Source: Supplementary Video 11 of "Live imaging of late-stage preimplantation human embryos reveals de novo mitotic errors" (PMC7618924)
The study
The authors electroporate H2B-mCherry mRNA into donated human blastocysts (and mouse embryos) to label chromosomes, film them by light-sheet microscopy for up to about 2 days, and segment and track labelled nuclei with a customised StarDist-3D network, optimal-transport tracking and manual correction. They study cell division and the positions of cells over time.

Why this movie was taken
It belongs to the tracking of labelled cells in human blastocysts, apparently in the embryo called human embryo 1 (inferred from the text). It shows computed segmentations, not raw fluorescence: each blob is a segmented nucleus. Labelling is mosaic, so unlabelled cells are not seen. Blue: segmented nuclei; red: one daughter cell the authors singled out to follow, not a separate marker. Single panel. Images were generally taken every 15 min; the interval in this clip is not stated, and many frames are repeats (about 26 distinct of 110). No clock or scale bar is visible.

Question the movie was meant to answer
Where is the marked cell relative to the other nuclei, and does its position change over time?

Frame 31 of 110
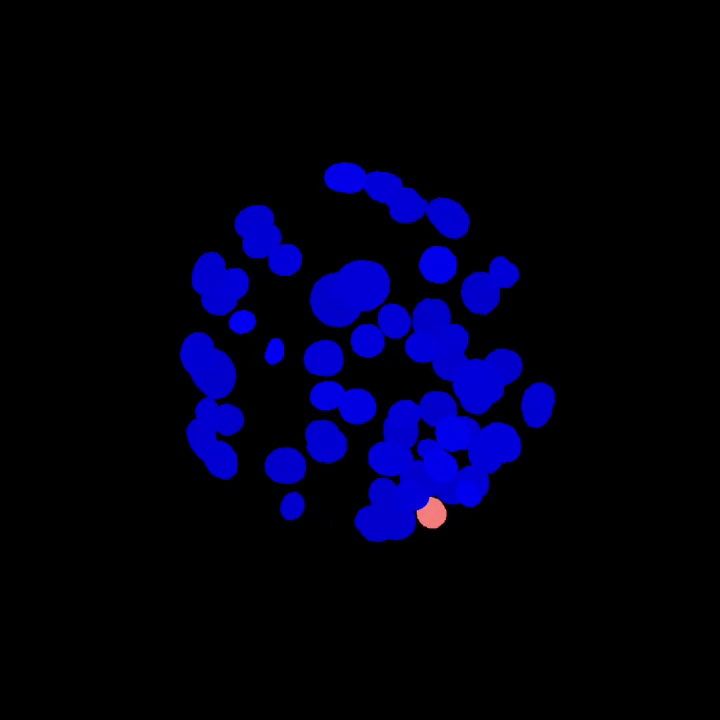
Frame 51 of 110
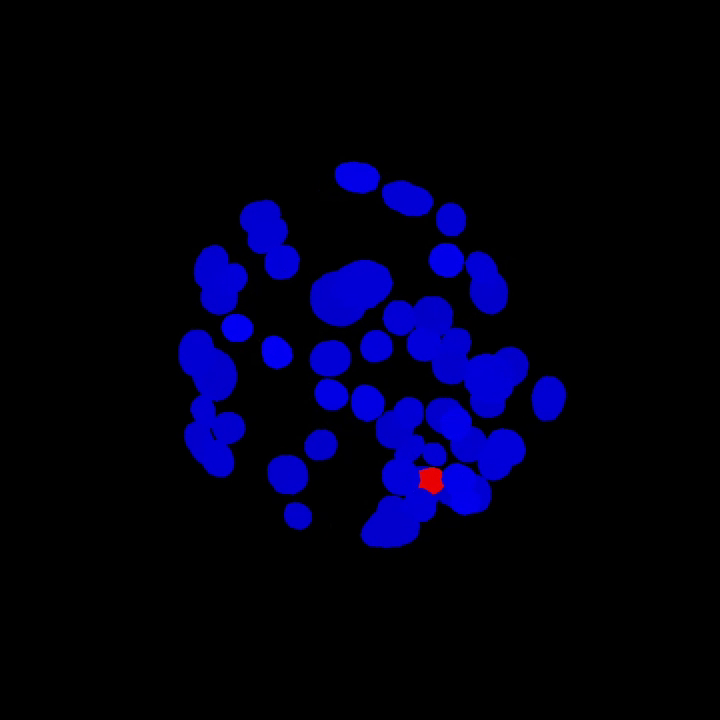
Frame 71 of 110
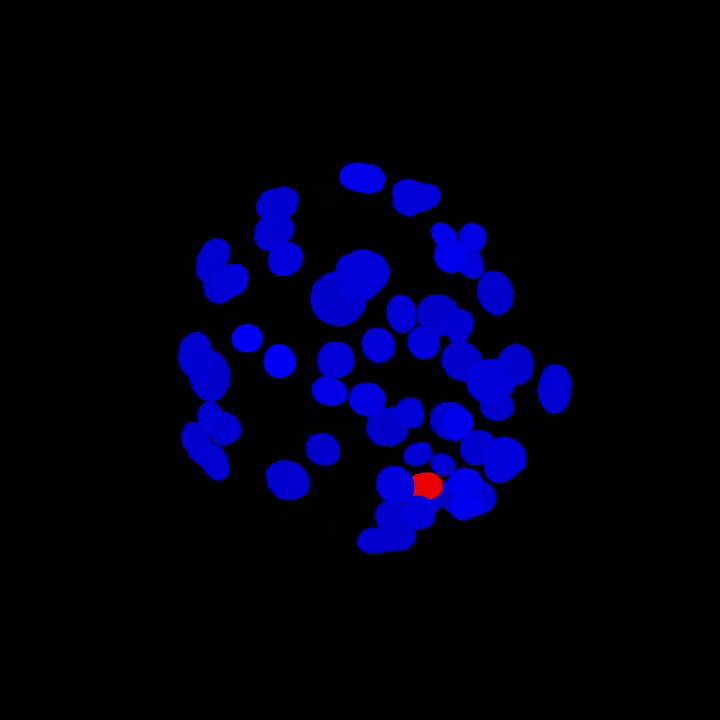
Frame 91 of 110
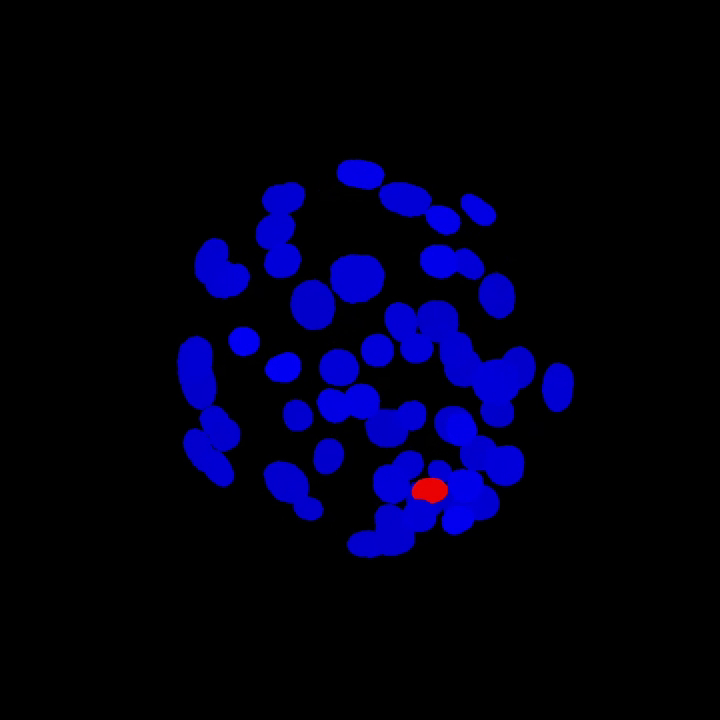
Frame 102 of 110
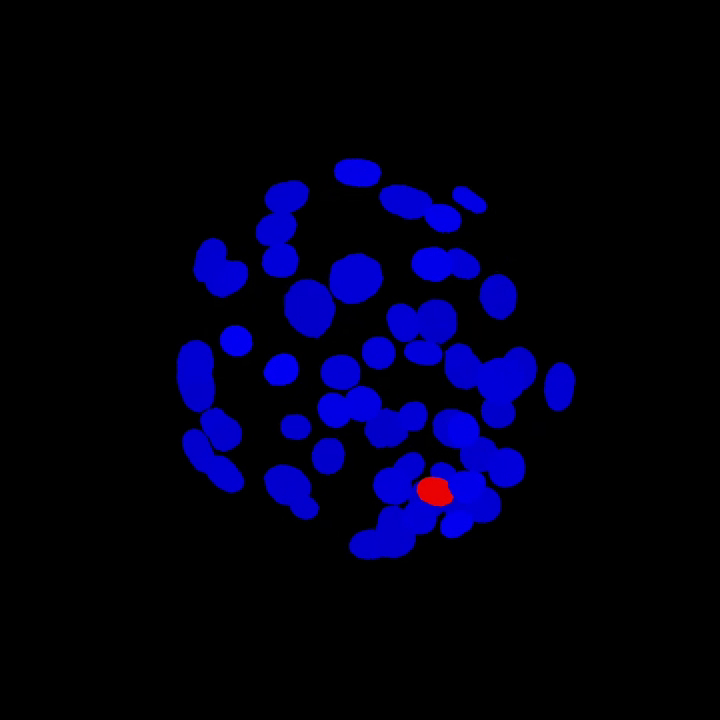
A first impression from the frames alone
The daughters of another rim division appear inside their parent's position, then return to the rim. The rim nucleus is smaller and rounder at frame 51 than at frame 41, and at frame 71 two small nuclei lie flanking and slightly inward of where it sat, by roughly half a nuclear diameter. At frames 81-91 both move back outward and flatten along the rim. The notes record the outward move but not the inward start. Established knowledge: dividing epithelial cells round up and daughters can reinsert into the layer. Inference: a brief inward excursion could be routine in this wall, and the marked cell could be a daughter that failed to reinsert, not one actively pulled inside.

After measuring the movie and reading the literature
Two newborn wall nuclei dip inward, then return
In one division in the outer wall of a filmed human embryo, the two computed daughter nuclei start slightly inside their parent's place and are back at or beyond it within 15-30 minutes, but most comparable divisions that could be judged do not clearly do this, and the cell that truly went inside started at the edge.

Two tests that the claim needs could not be run. No movie opened gives distance to the embryo surface in 3D, and the daughters are too dim to follow in the raw panel once they decondense. What follows is a projected, segmented event.

The wall of a blastocyst is a thin epithelium; the question is whether a dividing wall cell briefly leaves the layer. The clip holds 11 time points. Video 7 shows the same view with one colour per track and fixes the step at 15 min and the identities: at step 77 the parent's colour is replaced by two new ones and the neighbours keep theirs.

The parent rounds. At the next division step the midpoint of the newborn pair is 10.4 px inside the parent's place, about a third of a nucleus, with a bootstrap range of -12.3 to -7.7. One step later it is outward again, +1.3 to +9.6. Only the inner daughter (-16.5) is clearly beyond noise; the outer one (-4.3) is not. One of 95 moves by other outer nuclei is as large as the pair's. Raw chromatin agrees with the inward part: one compact body, then two faint ones further in, one ambiguous. The return rests on segmentation alone.

Repetition is weak. Of seven rim divisions judged by eye in three embryos, two dip beyond the control range, both in embryo 1; one more is within noise and four do not dip. An automatic average leaned inward, but many of its pairings were false.

The likeliest cause, not tested, is rounding and re-flattening of a thin cell. A shared dimple of the wall is a serious rival: two wall neighbours move inward at the same time by 4.6 and 2.5 px, and a fragmented nucleus joins the pair and leaves. Movement out and back around mitosis is known from organoids and confined cultured cells. What remains new is the direction, toward the cavity rather than the apical face, in one or two divisions.

The first reader's further step came out against. The marked cell does not start inside and fail to return. It is at the rim for two time points, then moves in and stays.

The passages read in the source paper report tangential divisions and the one internalised daughter but no dip-and-return. Its figures could not be opened; the Reporting Summary page viewed is silent. Verdict: a small single event, seen in the segmentation, a probable instance of familiar mitotic rounding, not shown to be routine.

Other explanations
1. Local dimple or crowding of the wall, about 25%. FOR: two wall neighbours shift inward at t7 (-4.6, -2.5 px) and one of them is at +3.6 by t9; a fragmented nucleus joins the pair at t7 and leaves by t9. AGAINST: neighbours move less than half as far, and a lateral one moves under 1 px between t7 and t9; only one of the two wall neighbours recovers. Could explain a third of the dip.
2. Segmentation bias on very dim, small, partly hidden nuclei, about 13%. FOR: the return cannot be seen in raw at all; one raw body is ambiguous. AGAINST: the inward raw shift agrees with the segmentation; occlusion biases the inner daughter outward.
3. Projection of a tangential move, about 10%. Needs roughly a nuclear diameter there and back in 30 min; not testable here.
4. Misassignment, about 2%. Against: colours.
5. Marked cell as a daughter that failed to reinsert: came out against, 0 of 1. It sits at the rim for two time points (hull distance 14.0, 18.4 px), then moves to 49-52 px and stays. Under 10%.

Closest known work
PMC12324399 (opened, passages; nearest): organoid epithelium, mitotic cells move apically, round, daughters reinsert. Same: out-and-back around mitosis. Left as new: one or two human blastocyst wall divisions with an inward (basal-side) shift, in projection only.
PMC4696517 (opened, passages): confined MDCK cells escape pillars to divide, daughters return. Differs: cultured cells, artificial confinement.
PMC7618924 (source; opened, passages): tangential divisions and one internalised daughter; no dip found.
PMC13641924 (opened, passages): mouse Tead4 knock-down outer cells internalise, some repositioned after division; not a return.
PMC5702049 (not opened, abstract only): interkinetic migration and daughter separation in organoids.

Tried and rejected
Automated detection gave 31 rim divisions, 25 measurable at the first step: median -3.5 px, 9 of 25 beyond the control 5th percentile. Crops showed many false pairings and whole-embryo jumps, so it is not counted. The 7 hand-judged divisions were chosen by eye after the values were known, so selection bias is possible. Embryo 1 steps 27, 34, 43, 56 and 59 were not counted because crowding made pairing doubtful. Hull distance for the daughters was dropped because they define the hull. A check used a faulty hull. Step-77 raw box centroids of a check were contaminated by bright neighbours; replaced by a check. Label values read as depth: rejected, they persist per track.

